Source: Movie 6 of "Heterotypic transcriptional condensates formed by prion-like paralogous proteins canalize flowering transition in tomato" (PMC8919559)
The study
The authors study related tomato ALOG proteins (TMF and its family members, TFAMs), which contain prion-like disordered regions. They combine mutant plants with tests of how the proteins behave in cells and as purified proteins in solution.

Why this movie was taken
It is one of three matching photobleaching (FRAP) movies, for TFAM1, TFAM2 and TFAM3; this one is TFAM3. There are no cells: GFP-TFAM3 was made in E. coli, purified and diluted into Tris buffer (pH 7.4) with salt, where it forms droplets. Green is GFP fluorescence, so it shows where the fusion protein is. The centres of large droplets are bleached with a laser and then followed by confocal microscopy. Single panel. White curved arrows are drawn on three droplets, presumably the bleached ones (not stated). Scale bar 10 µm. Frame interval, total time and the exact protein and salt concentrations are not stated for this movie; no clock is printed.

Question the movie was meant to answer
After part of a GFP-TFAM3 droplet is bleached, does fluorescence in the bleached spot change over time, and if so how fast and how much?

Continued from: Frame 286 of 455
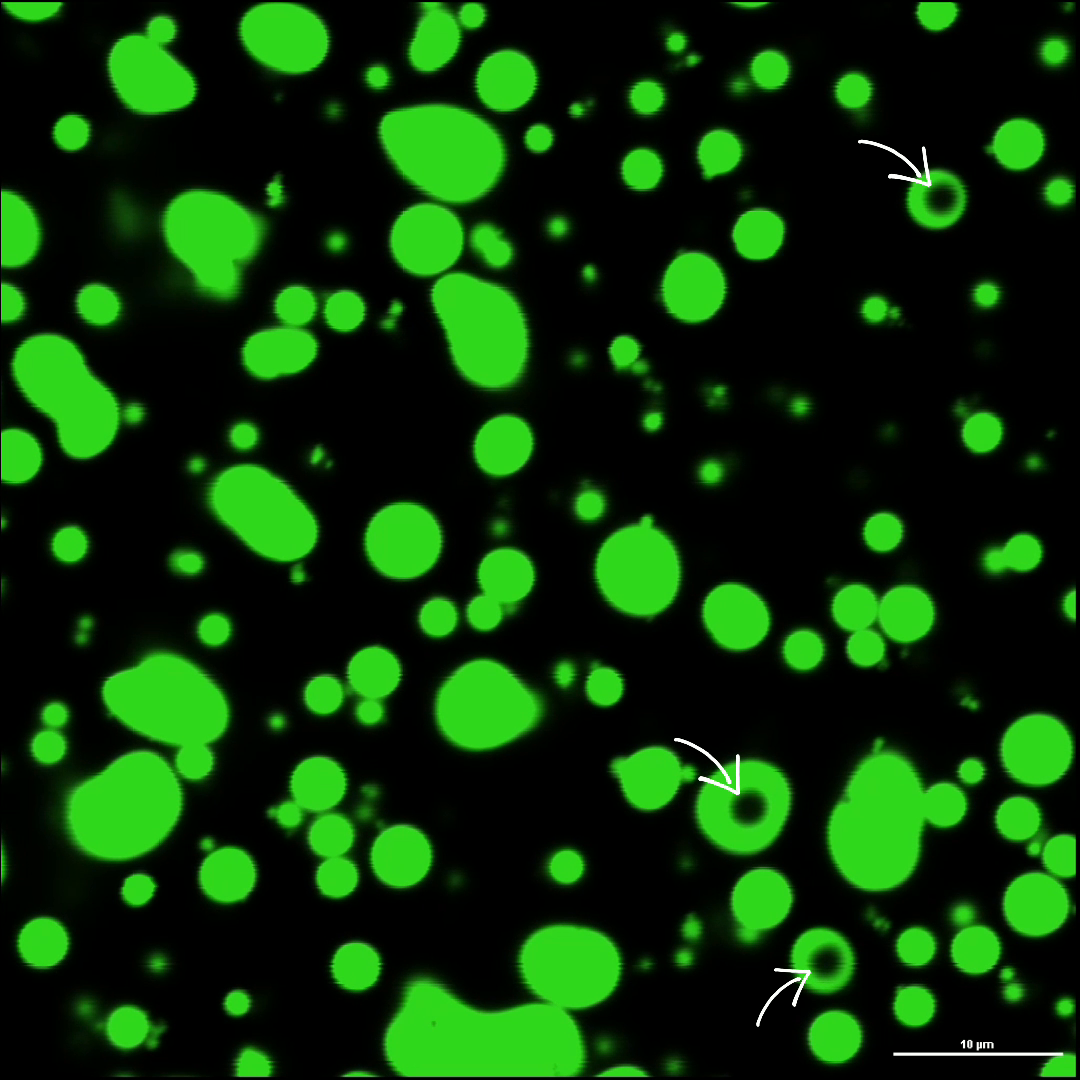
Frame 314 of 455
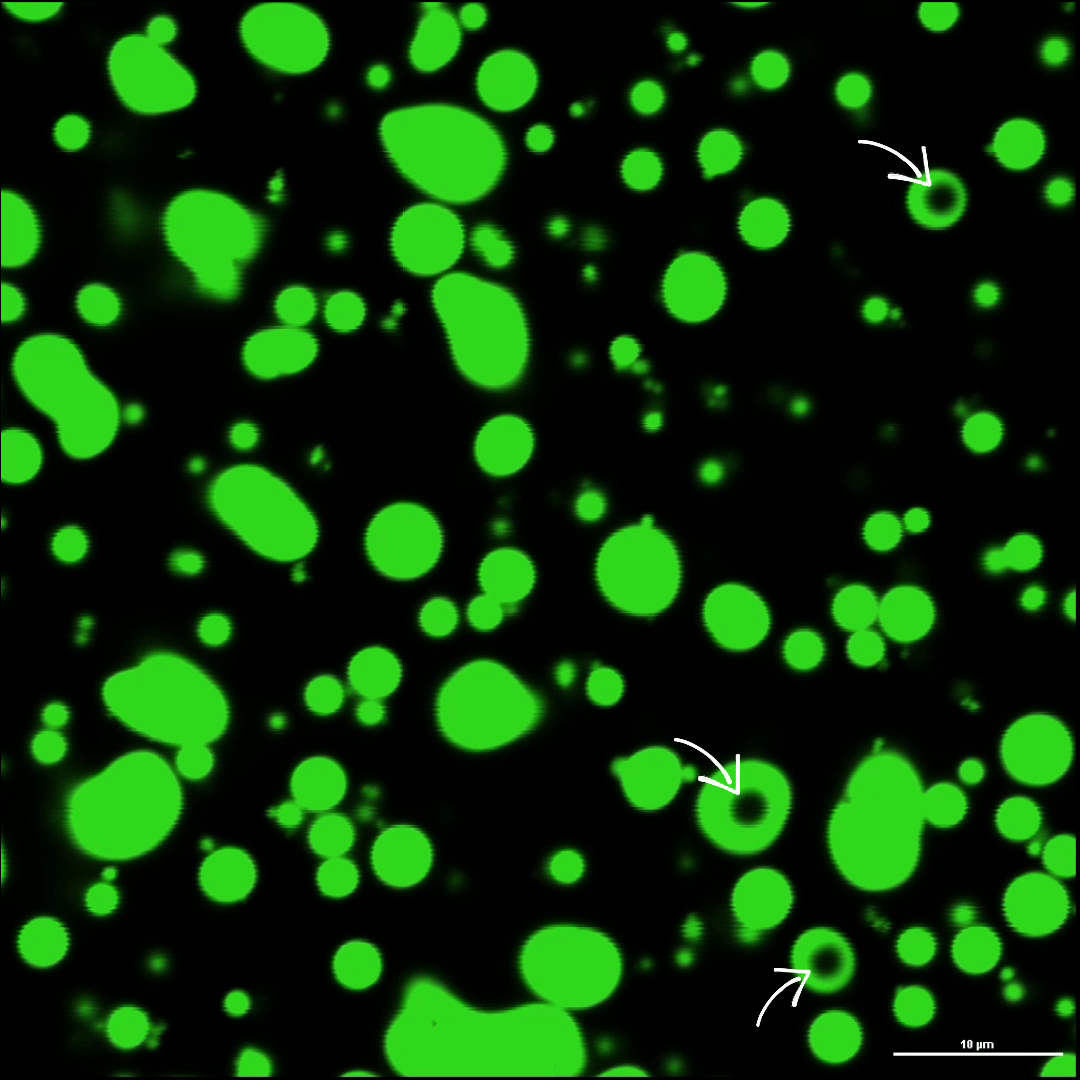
The GFP-TFAM3 inside the bleached droplets hardly redistributes over these 28 frames. The three bleached zones rise by about half a percentage point or less, staying at roughly 12 to 17% of their displayed loss, so exchange continues but has become very slow.

Whole droplets remain free to move until they lodge. The largest of the recent arrivals shifts about 0.8 µm within five frames, then stays put at nearly constant size, as expected if it has reached the glass. A smaller recent arrival moves about 2 µm sideways. A droplet about 1.5 to 1.8 µm wide, probably the same one throughout, fades in and out of focus while wandering several micrometres. Brownian motion or weak flow could drive this.

Another small droplet, about 1.5 µm wide, arrives beside a larger one by frame 314 and remains distinct, though its contact is too recent to test fusion. Several lumpy bodies keep their outlines throughout this interval, so motion during the scan cannot explain those; they are probably small droplets stuck together without coalescing.

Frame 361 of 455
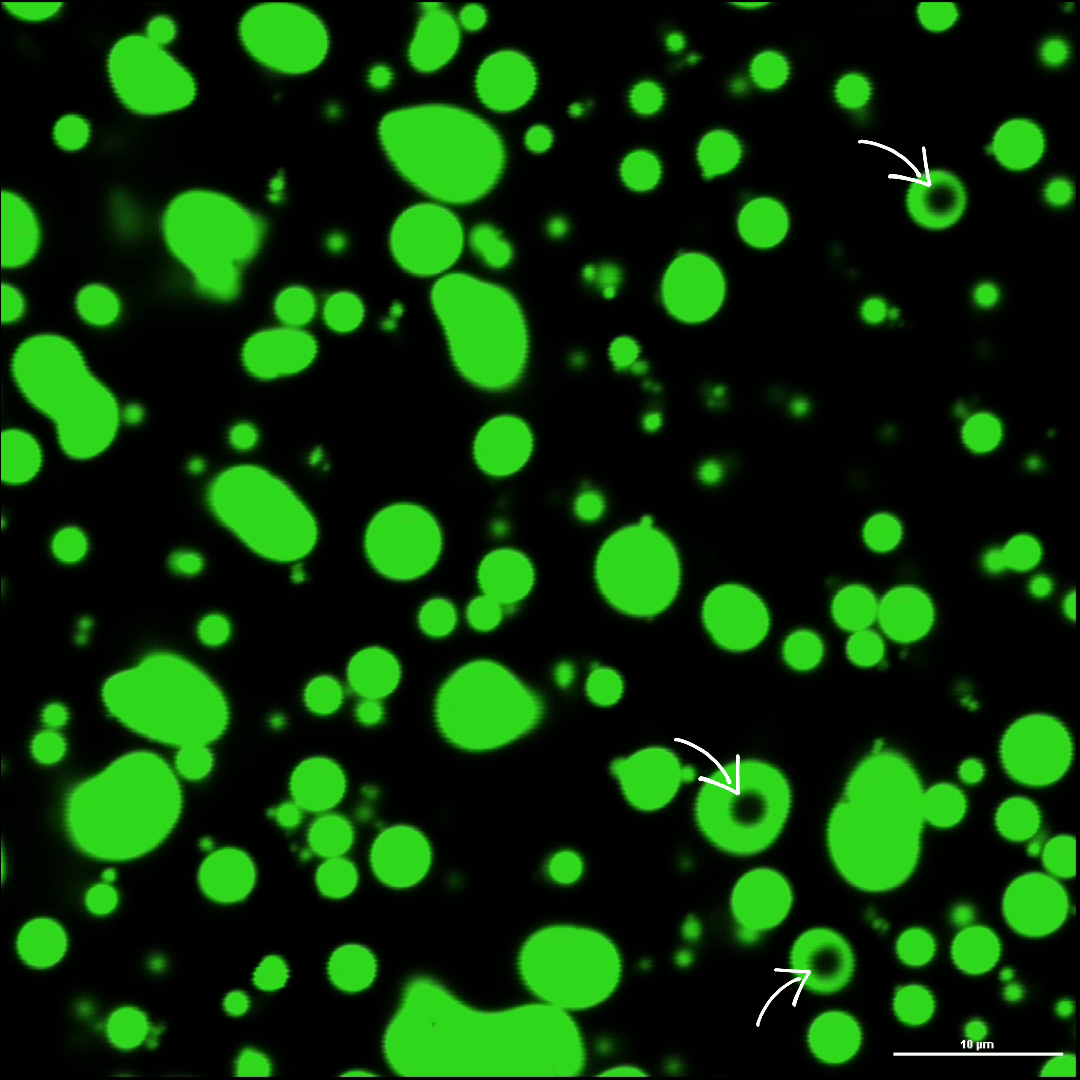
The GFP-TFAM3 inside the bleached droplets still creeps inward: over another 47 frames the bleached zones reach about 13 to 18% of their displayed loss, and the dark centres narrow slightly. The cores are far from filled, so the interior stays very viscous or partly gelled.

Not every approach between droplets ends in sticking. The small droplet that had reached a larger neighbour by frame 314 blurs and is gone by frame 322, while the neighbour keeps its size. It probably drifted out of focus rather than fusing, so that contact tells us nothing about coalescence. Elsewhere, a droplet about 1.4 µm wide shifts by a micrometre or two between sampled frames, then stops near a touching pair by about frame 334.

Other bodies do lodge. A body that comes briefly into focus as a droplet about 2 µm wide moves a further 2 µm by frame 322 and joins a smaller one; the resulting cluster tilts or shifts in depth but stays lumpy through frame 361. This fits sticking without rapid coalescence, although height differences could separate its parts. A droplet about 2 µm wide arrives late near the broad lobed droplet at the field edge, far from the bleached ones, showing that condensed protein is still settling.

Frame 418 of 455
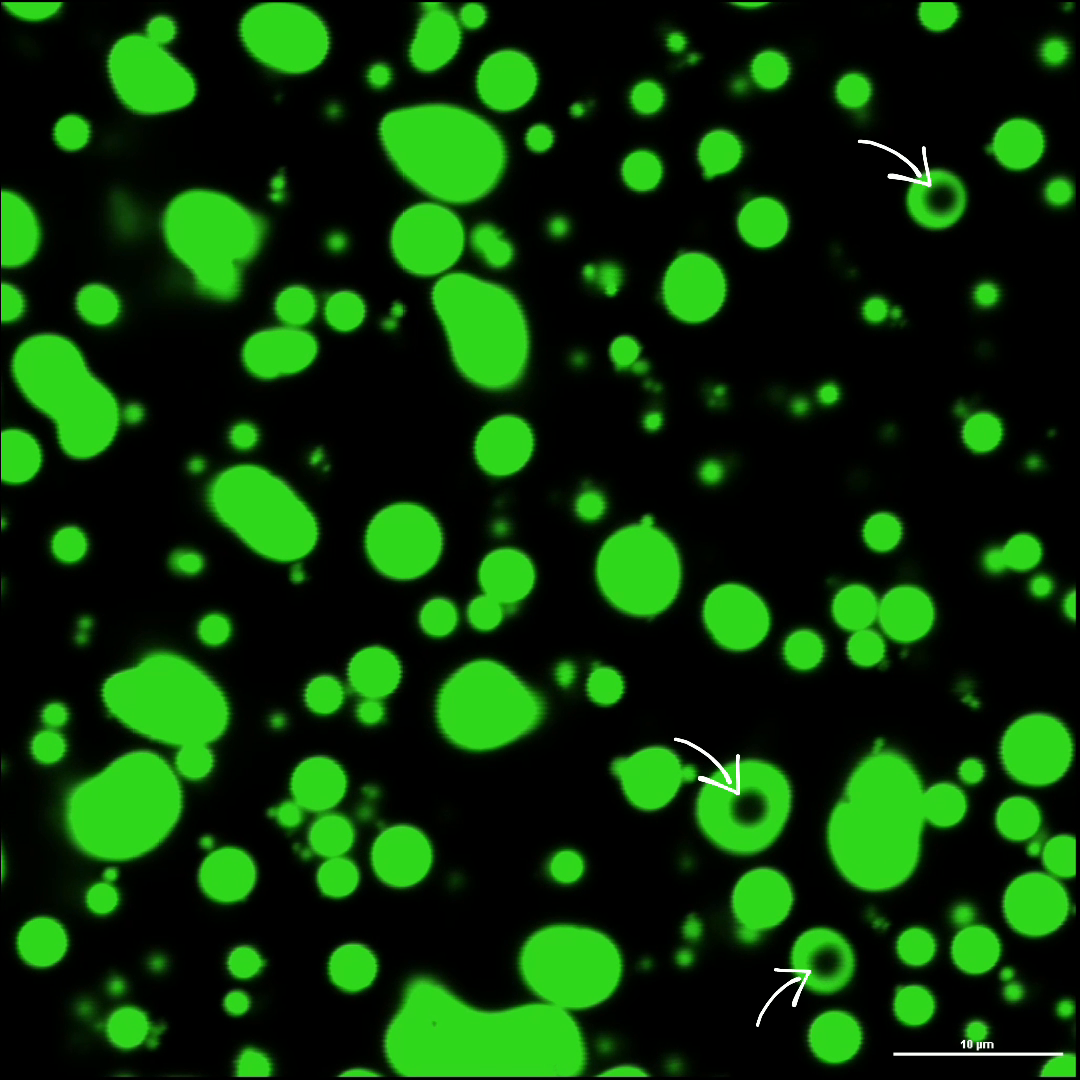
The GFP-TFAM3 inside the bleached droplets is still exchanging, barely. Over another 57 frames the bleached zones gain about one percentage point or less, to about 13 to 20% of their displayed loss, with the largest droplet again the slowest. With the movie nearly over the cores remain obvious, so a very viscous or partly gelled interior is the best explanation.

Whole droplets remain far more mobile than the protein inside them, until they lodge. The 2 µm newcomer near the broad lobed droplet at the field edge, slightly distorted at frame 361, shifts about 1.5 µm by frame 362 and then holds its place, mostly round with a small spur. It stops close to a smaller droplet without fusing, as expected if the glass catches it. A droplet about 1.5 µm wide appears near a larger one at frame 371; by frame 374 a similar one is almost 6 µm away, and it comes to rest nearby by about frame 378. This is probably the same droplet drifting, though a separate arrival cannot be excluded. A fainter body also settles near the lower-left cluster by frame 386 and stays, so sedimentation continues, but more sparsely.

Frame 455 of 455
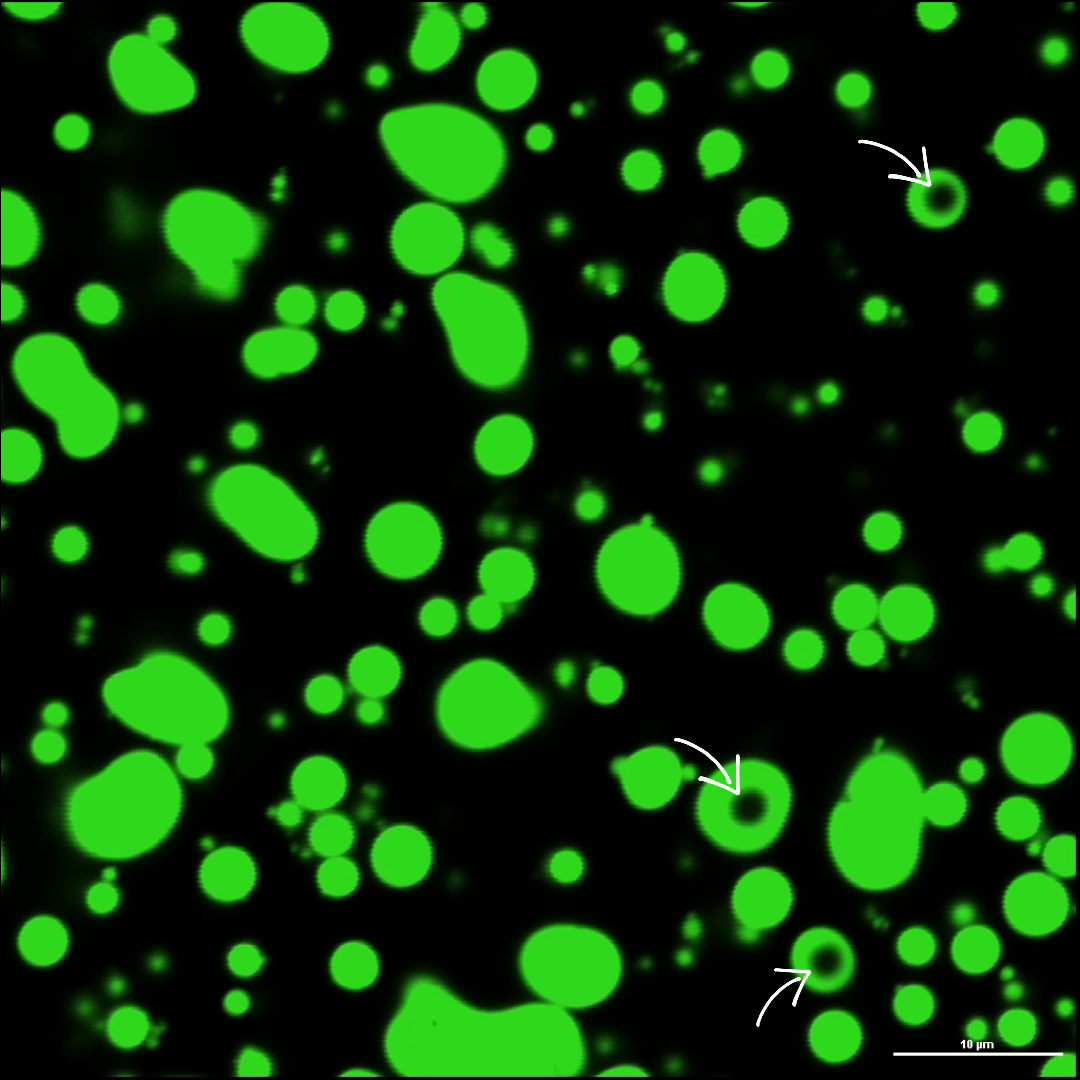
The GFP-TFAM3 in the bleached droplets ends the movie only slightly mixed. The bleached zones have regained about 14 to 20% of their displayed loss, and the half-bright width of the cores has fallen from about 1.8 to 1.9 µm to about 1.6 to 1.8 µm. The answer to the FRAP question is therefore a slow, small recovery that is still creeping up, with no plateau seen and no rate in seconds. It spreads inward from the margins and rises roughly with the square root of frame number, as diffusion would. Bright protein has stayed about a micrometre away throughout, so the limit is movement within the condensed phase, probably because contacts between chains are long-lived. A very viscous liquid and a gel with a mobile minority both fit.

Condensed protein still settles: a droplet about 2.3 µm wide, only a blur at frame 443, is in focus by frame 448 in the same corner as the lowest bleached droplet, and a faint, lumpy body arrives above a touching pair. Long-standing contacts between droplets still show no widening necks.

These are purified droplets, so whether TFAM3 is equally slow in plant cells remains open.

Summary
Purified GFP-TFAM3 forms condensed droplets in buffer without any cell machinery. At frame 1 many are round, which suggests they once flowed, while others are lobed like unfinished fusions. At frame 5 lasers have bleached the centres of three droplets (about 4 to 6 µm wide), leaving dark cores about 1.9 µm across inside bright shells. The cores stay obvious to frame 455, but they are not static: their margins blur inward and their centres brighten slowly in all three droplets. The chains therefore mix very slowly, probably because long-lived contacts make the phase very viscous or partly gelled.

Whole droplets remain mobile. New ones enter the focal plane throughout, bobbing in depth or drifting, which fits sinking from above. They then lodge, probably on the glass. Contacts made by frame 82 still show no widening neck at frame 455, and lobed droplets keep their shapes, though adhesion could contribute. No frame interval is given, and about a third of frames nearly repeat the one before, so all times are frame numbers.

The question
Yes, fluorescence in the bleached spots changes, but little and slowly. The bleached zones regain about 4 to 5% of their displayed loss by frame 35, 10 to 12% by frame 139, 11 to 15% by frame 238, 13 to 18% by frame 361 and 14 to 20% by frame 455. The gain slows with time, roughly as the square root of frame number, and starts at the margins, as diffusion from the shell would. No plateau is reached. Unbleached droplet edges do not change, so focus drift is an unlikely cause.

"How fast and how much" is answered only partly. Without a frame interval there is no rate in seconds. Pre-bleach signal and shells are clipped, so the percentages are rough and the true fractions could be lower, while imaging-induced fading would act the other way. In the paper's matching movies, measured the same way, TFAM2 spots regain about 34 to 41% and TFAM1 spots about 11 to 19%; unknown intervals and different shapes prevent a comparison of rates. Raw, timed intensities are needed.

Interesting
1. Peanut-shaped droplets keep their notches here (frames 1 to 455), yet in the paper's fusion movie of the same protein a peanut-shaped droplet rounds from a length-to-width ratio of about 1.4 to 1.1. TFAM3 is thus able to flow, and the static shapes here may reflect ageing, glass adhesion or a shorter movie. Moderately sure. Test: bleach and fuse droplets at set ages after dilution, using optical tweezers away from glass.

2. Small droplets persist beside much larger ones. Those under about 1.5 µm lose roughly 5 to 10% of apparent width by the end while large ones keep theirs, which could be imaging-induced fading of unclipped droplets or very slow ripening. Little protein probably passes through the buffer. Low confidence. Test: bleach whole droplets, measure the dilute phase, and mix droplets carrying two different labels.

3. Lumpy clusters of tiny bodies keep their outlines, such as one that drifts in beside the lowest bleached droplet and stays lumpy from frame 13 to frame 455. They may be small droplets that hardened before meeting, or amorphous aggregates. Low confidence. Test: high-resolution imaging in three dimensions, with dilution or salt changes to see whether they dissolve like round droplets.

